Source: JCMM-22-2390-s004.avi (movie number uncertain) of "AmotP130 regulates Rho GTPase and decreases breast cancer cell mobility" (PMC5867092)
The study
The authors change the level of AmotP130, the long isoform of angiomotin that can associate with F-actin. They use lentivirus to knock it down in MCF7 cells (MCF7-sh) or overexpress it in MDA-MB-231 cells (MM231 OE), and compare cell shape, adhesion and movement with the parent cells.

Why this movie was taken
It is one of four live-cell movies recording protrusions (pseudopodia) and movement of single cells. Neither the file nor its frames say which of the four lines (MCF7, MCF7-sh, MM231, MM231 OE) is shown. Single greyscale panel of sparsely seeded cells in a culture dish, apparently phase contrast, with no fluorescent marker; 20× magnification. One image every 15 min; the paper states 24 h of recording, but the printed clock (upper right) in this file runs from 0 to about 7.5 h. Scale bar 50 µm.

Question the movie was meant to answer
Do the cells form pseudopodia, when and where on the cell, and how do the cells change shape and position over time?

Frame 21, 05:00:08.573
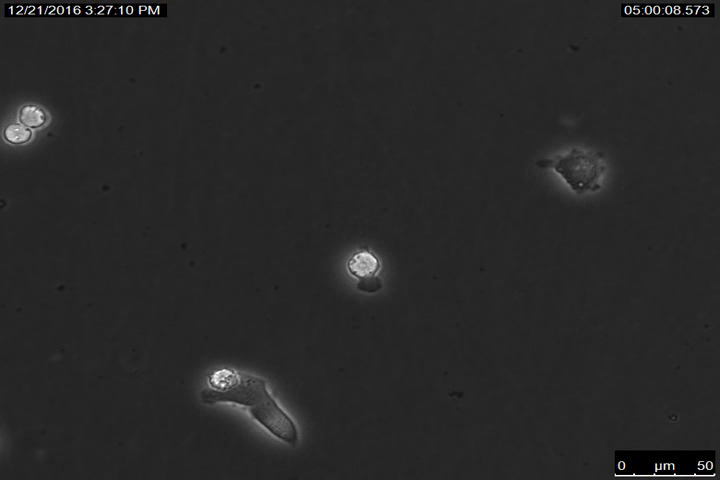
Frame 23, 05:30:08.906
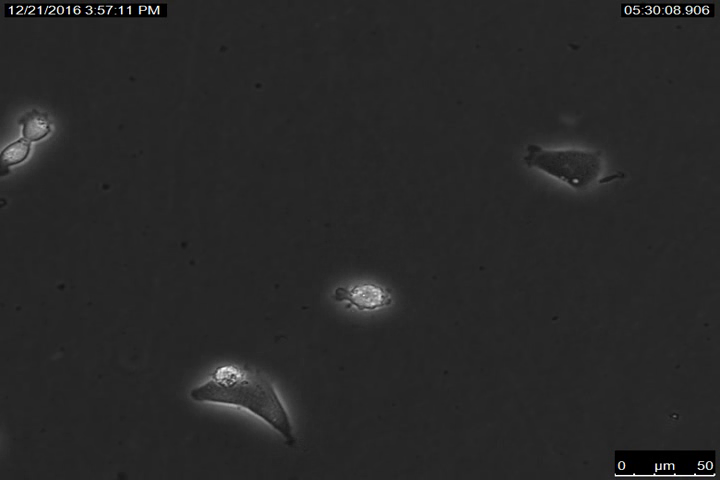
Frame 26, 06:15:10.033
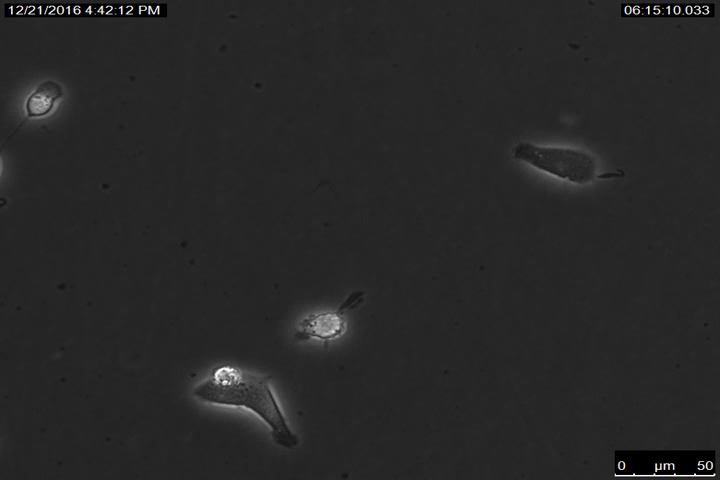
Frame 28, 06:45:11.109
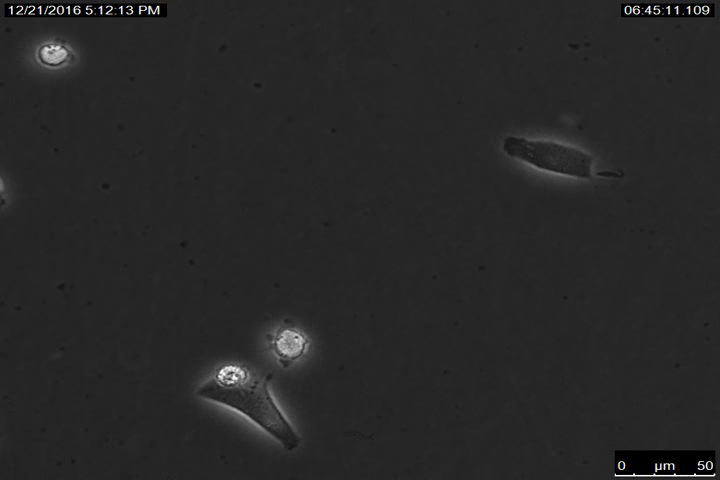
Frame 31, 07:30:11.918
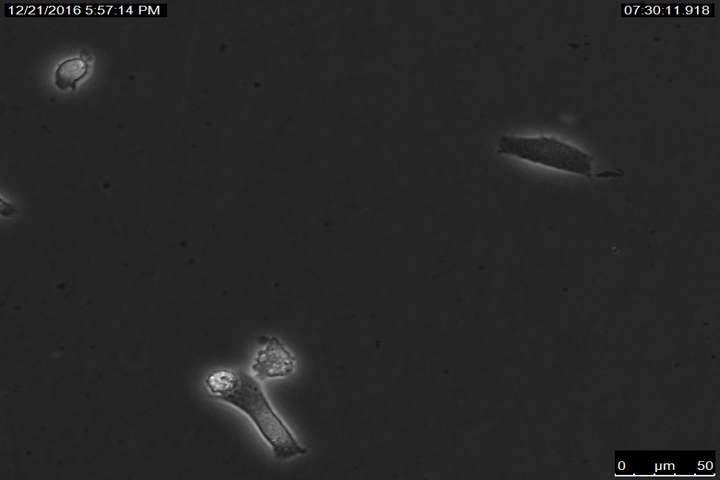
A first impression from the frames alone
A visible sister-cell border disappears over an hour after furrowing, then a step in thickness returns. Seen: a deep furrow at frame 16, a narrow waist until about frame 20, a thin line at frame 22, no resolvable border at frame 23, and from frame 29 a thicker, brighter distal part meeting a thin granular part, fairly sharply by frame 31. Known: a furrow can regress and give a binucleate cell, and sister cells can also overlap tightly. Inference: the returning step favours two overlapping or re-adhered sisters, but late regression is possible. The other sister pair lost its visible link by frame 27, so the two divisions end differently in one dish. If this is cytokinetic failure, an F-actin-associated protein such as AmotP130 would be a reasonable candidate to test, although the line is unknown.

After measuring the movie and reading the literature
Divided sister cells come to share one outline
In one of two cell divisions in this breast cancer movie, the two daughters kept a broad contact, showed a faint line between them 90 minutes later, and then shared one outline to the end, but without nuclear or membrane markers the movie cannot say whether they merged or only lay pressed together.

The deciding test cannot be run: nuclei and membranes are unmarked and the file stops at 7.5 h. What follows is one event, in one of two divisions in this movie.

When a cell divides, a furrow pinches it into two daughters joined for a while by a thin bridge. The larger cell of the lower pair rounds at frame 15 and is furrowed at 16; at 17 its daughters are two bodies with a narrow contact. They then spread, joined by a waist of about 7.5 um at its narrowest, at frame 19. From 21 the waist is gone. At 22 a straight pale line still crosses the structure; from 23 to 31 the eye cannot find it. My detectors did not prove this loss, because edges and granules score as highly.

The first reading needs one correction. The thick distal part beside a thin proximal part does not disappear and return at 29: its excess brightness is 1.7-2.6 times that of the proximal part at 21-26, 1.3 at 27 and 2.8 already at 28. The undivided mother varied by up to about 1.6-fold, so 9 of 11 frames exceed a single cell while 27 and 30 do not. This favours two sisters but does not prove it.

The other pair shows bars across its neck, then a thread, then separation by 27. The pair in question never forms a thread, the best point for regression; yet its own spreading and the rounded partner may have pressed the daughters together. Elsewhere, two cells part, overlap and part again. No other movie holds a second followed division.

I put contact or overlap at 65-70%, regression at 25-30% and re-fusion at about 3%. The cause is untested.

The paper does not report this in the passages and figures read; all three supplements were opened and none shows the experiment. Figure 3C does match this field to parental MCF7, so AmotP130 is probably unaltered here and nothing links it to the event.

Either outcome is known: untreated MCF-7 cells fail cytokinesis in about 0.4% of cases, and regression half an hour to 2.5 h after furrowing is documented in hepatocyte organoids. The rest of the stated 24 h recording could decide, by showing two cells leaving or one cell dividing.

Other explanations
1. Late furrow regression to one binucleate cell, about 25-30%. For: wide waist that re-widens after 19, then one smooth contour for about 2 h; timing lies in the half an hour to 2.5 h range seen in hepatocyte organoids. Against: line at 90 min, step, low base rate. Untested: nuclei not resolvable.
2. Re-fusion after complete division, about 3%; spontaneous fusion of MCF-7 pairs about 0.4%. Cannot be told from rival 1 here.
3. Imaging artefact for the shape change, under 5%. Haloes and compression could, however, hide a thin border after 22.
4. AmotP130 effect: not supported. Figure 3C matches this field to parental MCF7, so no altered AmotP130 is present if that match is right.

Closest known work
Nearest: PMC6721694 (opened), live imaging of MCF-7; spontaneous cytokinesis failure about 0.4% and pair fusion about 0.4% in controls, raised by heat; cites bridges retracting separated HeLa cells into a binucleate cell. Same line and, if this is regression, same kind of event; differs in following fate and in heat as the subject. What is left as new: nothing beyond one undecided example.
PMC11090133 (opened): regression half an hour to 2.5 h after furrow onset in human hepatocyte organoids, with markers.
PMC5412395 (opened): review; v-Src causes furrow regression seen by time-lapse.
PMC3382615 (opened): SK-1 knockdown in MDA-MB-231 gives 4N/8N and multinucleate cells.
PMC6385204 (opened by keyword): AmotP130 in the same lines; the passages returned concern cell-cycle fractions, not cytokinesis.
PMC5438690 (search only): unsuccessful mitosis in spheroids. One search joining angiomotin and cytokinesis returned no paper that joins them.

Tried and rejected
Unrestricted line detector: found edges and granules. Transverse detector: frame 22 above 23, but not above all later frames, so border loss is not proved. A new step at frame 29: rejected, since it is present at 21-26 and 28. Step as proof of two cells: rejected, since 2 of 11 frames lie in the undivided-cell range. AmotP130 link: not supported, since the field matches the parental line. Second followed division elsewhere: none in 131 frames. Counting nuclei: not possible.

